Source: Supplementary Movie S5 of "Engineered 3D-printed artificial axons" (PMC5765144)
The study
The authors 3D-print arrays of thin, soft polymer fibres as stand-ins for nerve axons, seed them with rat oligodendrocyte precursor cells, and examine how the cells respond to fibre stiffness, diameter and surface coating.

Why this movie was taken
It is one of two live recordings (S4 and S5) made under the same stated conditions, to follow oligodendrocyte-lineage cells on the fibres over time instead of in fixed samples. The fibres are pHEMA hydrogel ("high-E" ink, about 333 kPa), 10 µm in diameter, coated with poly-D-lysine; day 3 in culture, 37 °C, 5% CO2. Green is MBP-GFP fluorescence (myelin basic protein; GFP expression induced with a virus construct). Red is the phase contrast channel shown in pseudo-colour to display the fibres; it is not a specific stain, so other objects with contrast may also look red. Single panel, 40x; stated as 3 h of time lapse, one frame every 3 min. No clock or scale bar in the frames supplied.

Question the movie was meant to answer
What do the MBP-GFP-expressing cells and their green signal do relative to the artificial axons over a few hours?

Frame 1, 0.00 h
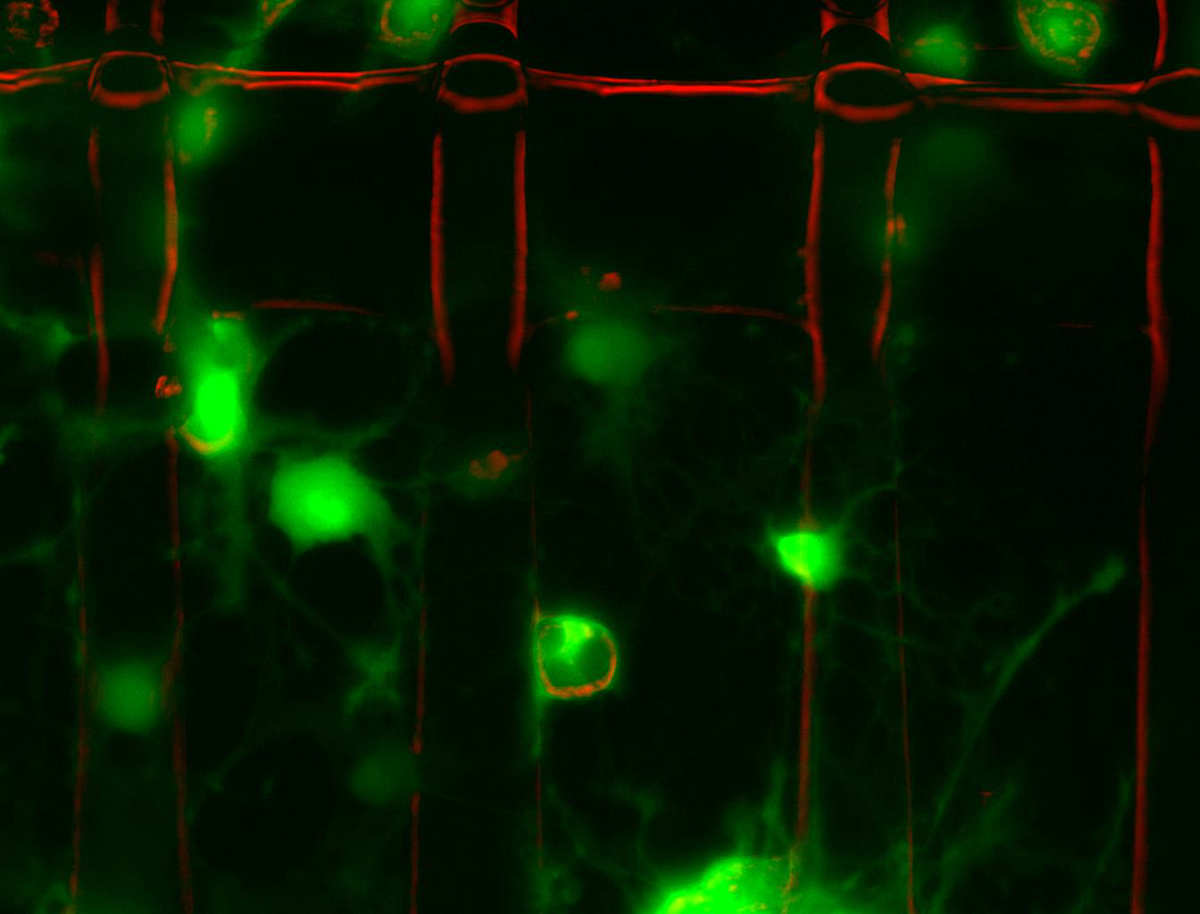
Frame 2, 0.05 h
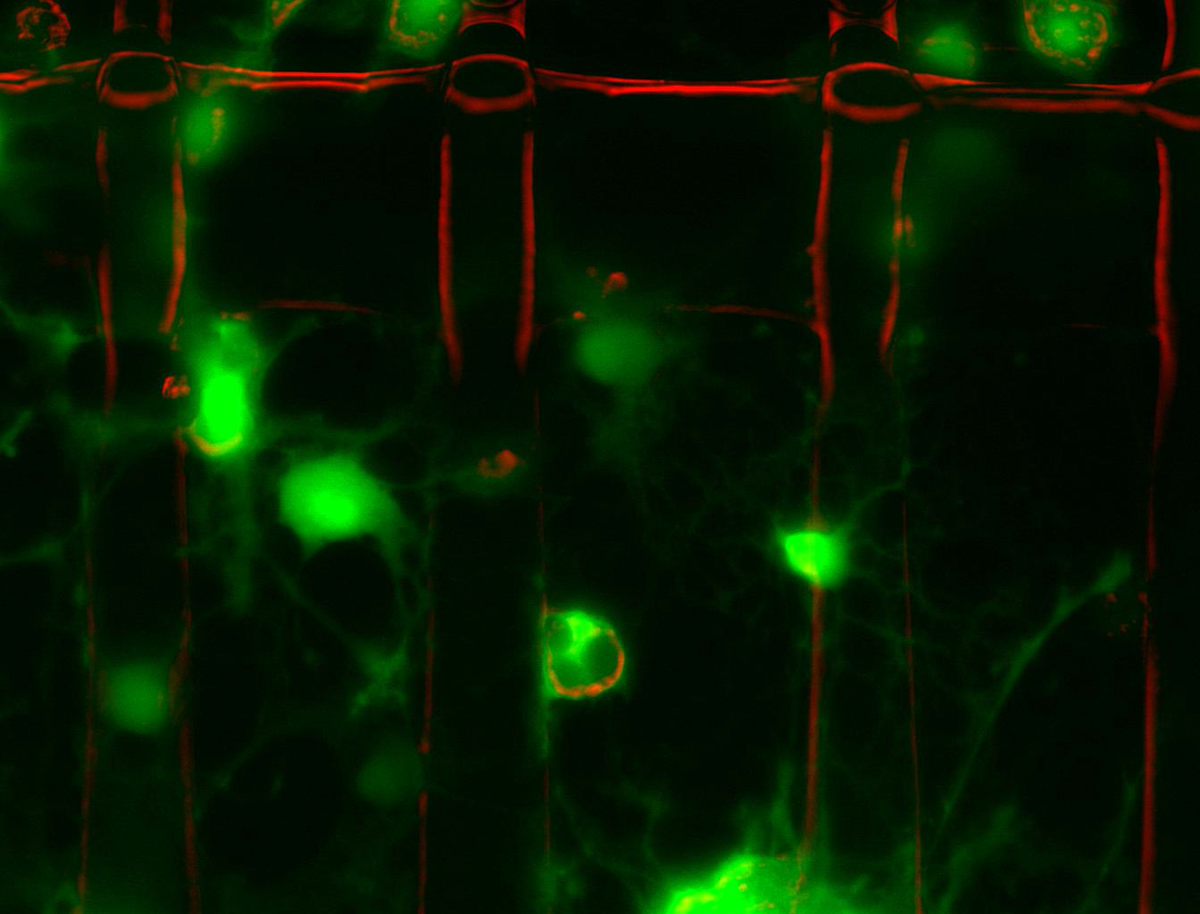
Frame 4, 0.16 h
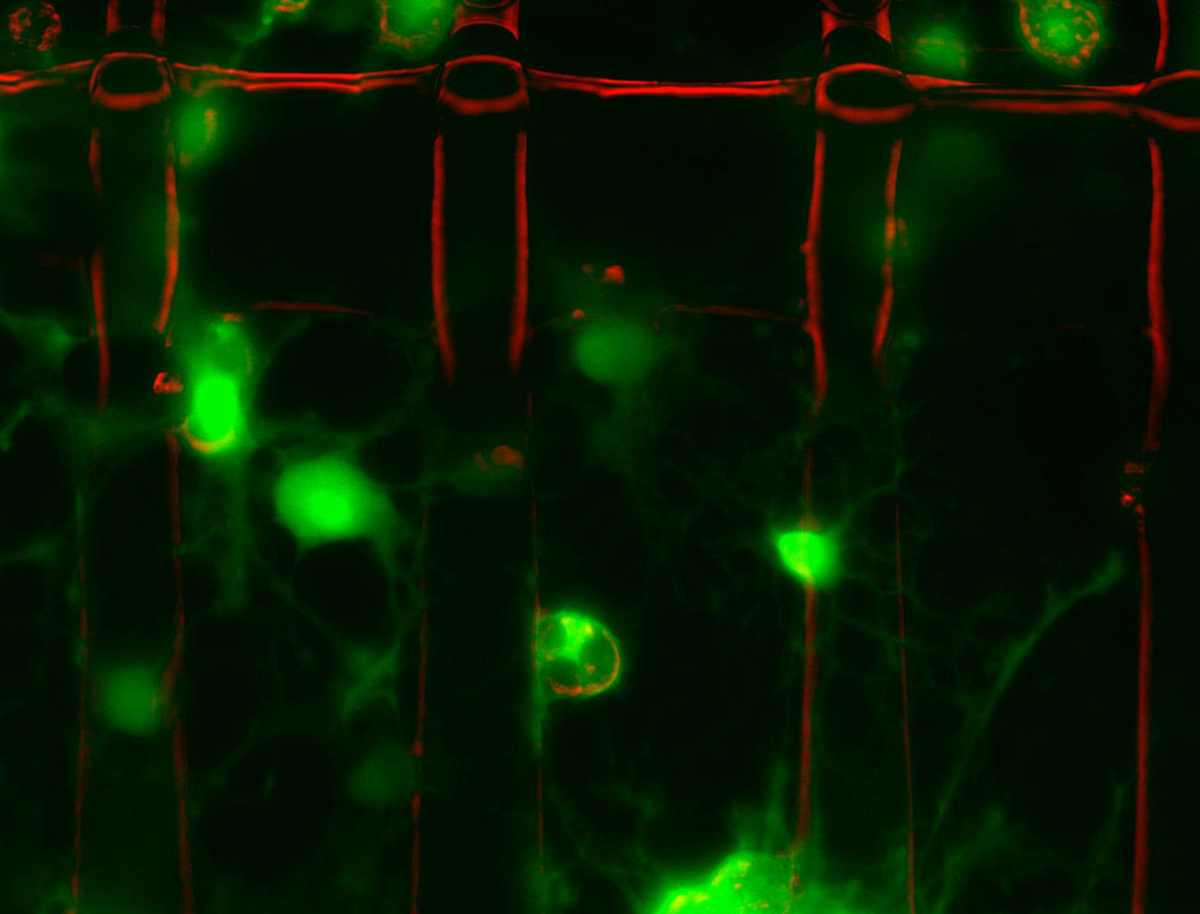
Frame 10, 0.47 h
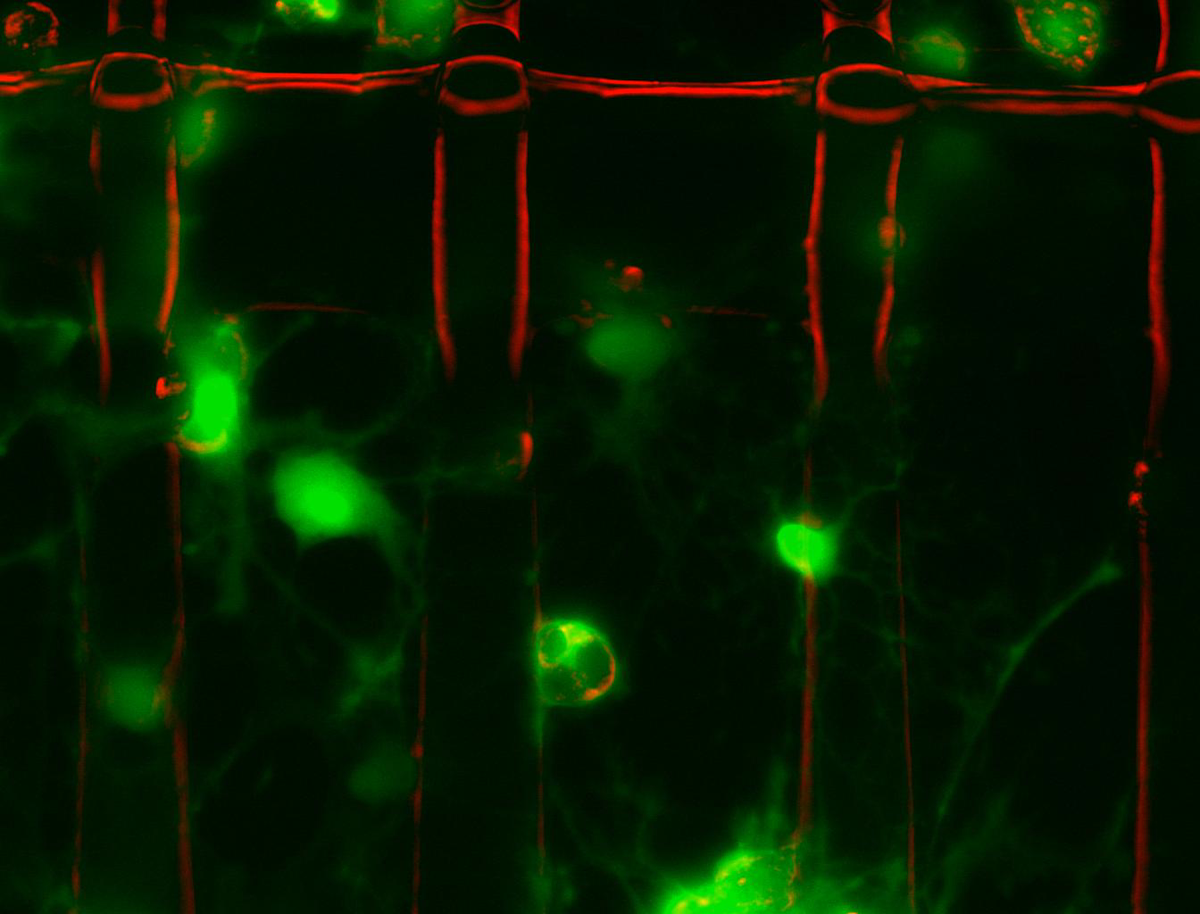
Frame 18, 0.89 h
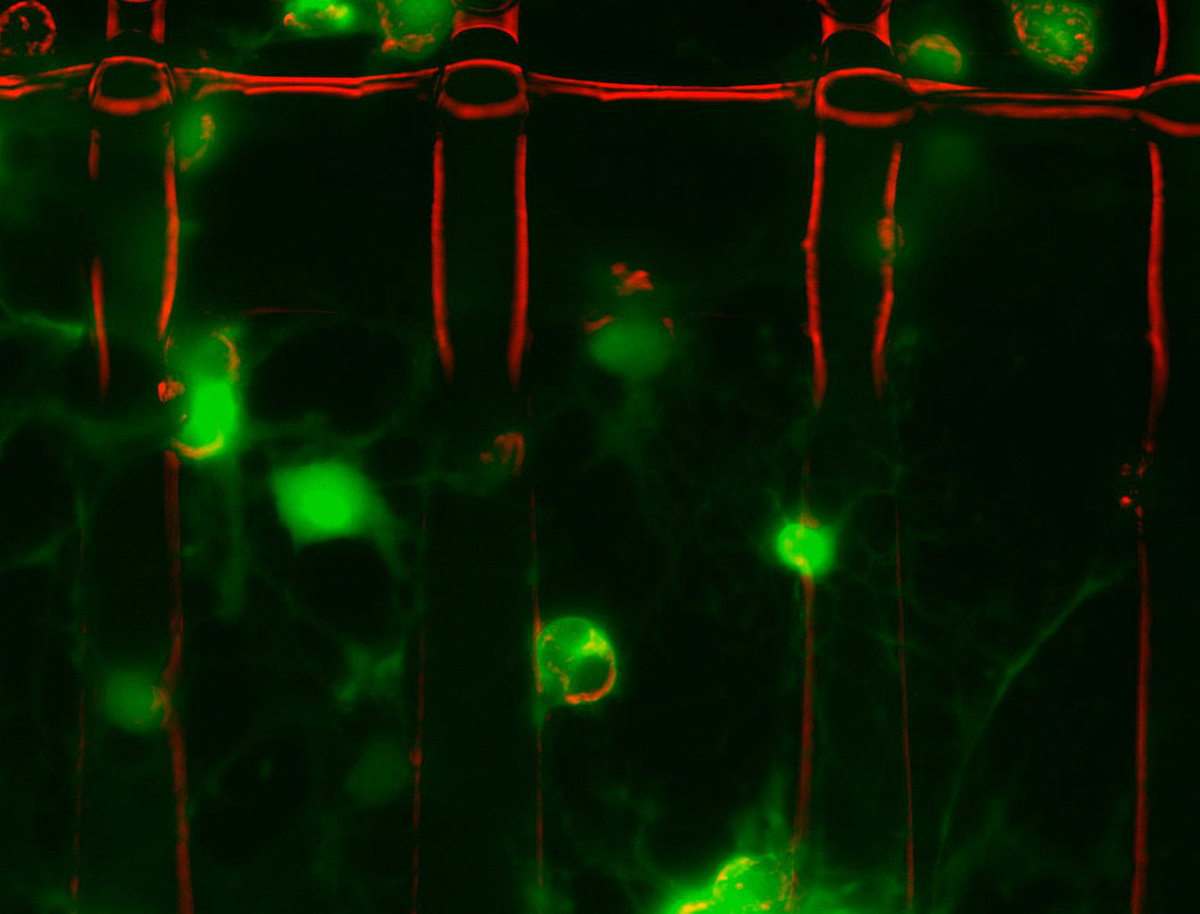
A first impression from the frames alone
A living cell appears to clear its large vacuole-like compartments. Seen: at the start large GFP-poor compartments fill most of the cell. GFP-rich strands then divide them, a small compartment sharpens at about 0.47 h, a large one persists to about 1.26 h, and by 1.5 h GFP and granules cover most of the profile. The border stays closed and the profile becomes slightly smaller. Inference: swelling vacuoles are usually read as a step toward death, whereas this order looks like volume recovery through fission, fusion or emptying of vacuoles. Rotation of the cell or overlying cytoplasm could mimic it.

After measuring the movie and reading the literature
Rounded cell's dark compartments fade, then partly return
In one rounded, GFP-expressing cell, large dark compartments took up less and less of the picture for about two and a half hours and then partly returned as the cell turned, so a single flat view does not show that the cell emptied them.

One cell in one movie (1 of 1) is at issue, and the deciding test, a z-stack or a marker of compartment volume, was never made. Whether the compartments emptied or were hidden therefore stays untested, as does whether the cell was healthy.

What is seen is a fading followed by a partial return. At frame 1 three GFP-poor lobes surround a bright wedge, with granules along their outer side. Granules come to lie over the right lobe between frames 25 and 28. The fraction of the interior below half maximum falls from 0.58 to 0.27 at frame 33 and 0.19 at frame 49. It is 0.37 at frame 50 and 0.34 at frame 58. The first reader's window ends at frame 34, before the return. By eye, lobes and a septum remain at low contrast in late frames.

The fading is not a simple imaging fault. A smooth neighbouring cell keeps a dark fraction of 0.22-0.26, and changes in dark fraction do not follow changes in focus (rho -0.09). I had leaned on lobe counts; those fail, because the same counter finds lobes in every frame of the smooth neighbour. An earlier set of areas was cropped and is replaced.

Two explanations remain close. Turning and rounding of the cell is my preference, at about 50%. The wedge turns from about 270 to 300-316 degrees while the lobes fade, and the dark area jumps back in the frame in which the wedge jumps from 284 to 246 degrees. Total GFP is constant to about 10%. Against it, contraction explains all of the brightening by one edge rule (outline 0.65) but only part by another (0.83), and the brightest signal does not rise. Partial, reversible loss of compartment volume is about 35%: dark fraction and outline fall together (rho 0.48, same mask). Frame 50 is also brighter across the field, so its event may include an acquisition change. A bleb-like, stressed cell is about 10%; a neighbour rounds up as well. Complete clearance, the headline, is about 3%.

In S4, two of two cells inspected by eye keep their internal structure. The source text, supplement and Figs 3-5, S2 and S7 say nothing of such compartments. Fig4-null oligodendrocytes already show vacuoles that come and go within hours. What is left as new is one ambiguous, unmarked cell, so the score is low.

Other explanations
1. Real but partial, later reversed, loss of compartment volume with cell shrinkage. About 35%. For: dark fraction and outline fall together; effect is specific to this cell and unrelated to focus change. Against: the dark area returns from frame 50 with little outline regrowth (0.83 -> 0.88), together with a turn of the wedge. Not separable from the best explanation in one plane.
2. Bleb-like lobes in an unwell or light-stressed rounding cell. About 10%. For: abrupt dark right lobe and larger outline at frame 50; a neighbour also rounds up. Against: at the start granules and a GFP rim lie outside the lobes, so they look internal. No viability test.
3. Complete clearance by fission, fusion or emptying, as proposed. About 3%. Against: dark fraction 0.34 at frame 58 and lobes visible late.
4. Bleaching, saturation, focus or display alone. About 2%. Against: neighbour's dark fraction stays 0.22-0.26, no relation to focus change.

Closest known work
Nearest: PMC4889328 (opened, passages read): in Fig4-null primary oligodendrocytes large perinuclear LAMP1-positive vacuoles are mostly stable for days, but some appear and disappear within hours (Video 5). Same: lineage, large compartments that vary over hours. Differs: mutant cells, marked compartments. Left as new: only one unmarked cell on printed fibres, at 3 min intervals, with an ambiguous cause.
PMC11542918 (opened, passages read): giant vacuoles in MCF-10A cells break up and are eliminated after reattachment; the proposed order, in epithelial cells with true elimination.
PMC5342458 (opened, passages read): review, vacuolization can be transient or irreversible.
PMC3676349 (not opened, abstract): oligodendrocyte processes retract and regrow without death.

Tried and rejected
Lobe counts by angular or h-minima: rejected as evidence, since the smooth neighbour gives at least 2 in 58 of 58 frames. Otsu mask: can drop dark lobes. A check areas, dark fractions and darkest patch: rejected, cropped at x=530. Focus and bleaching as sole causes: rejected. 'Compaction predicts the whole rise in median': withdrawn, it depends on the edge rule. GFP synthesis or leakage: no sign, total 0.89-1.06. Duplicate frames: none.

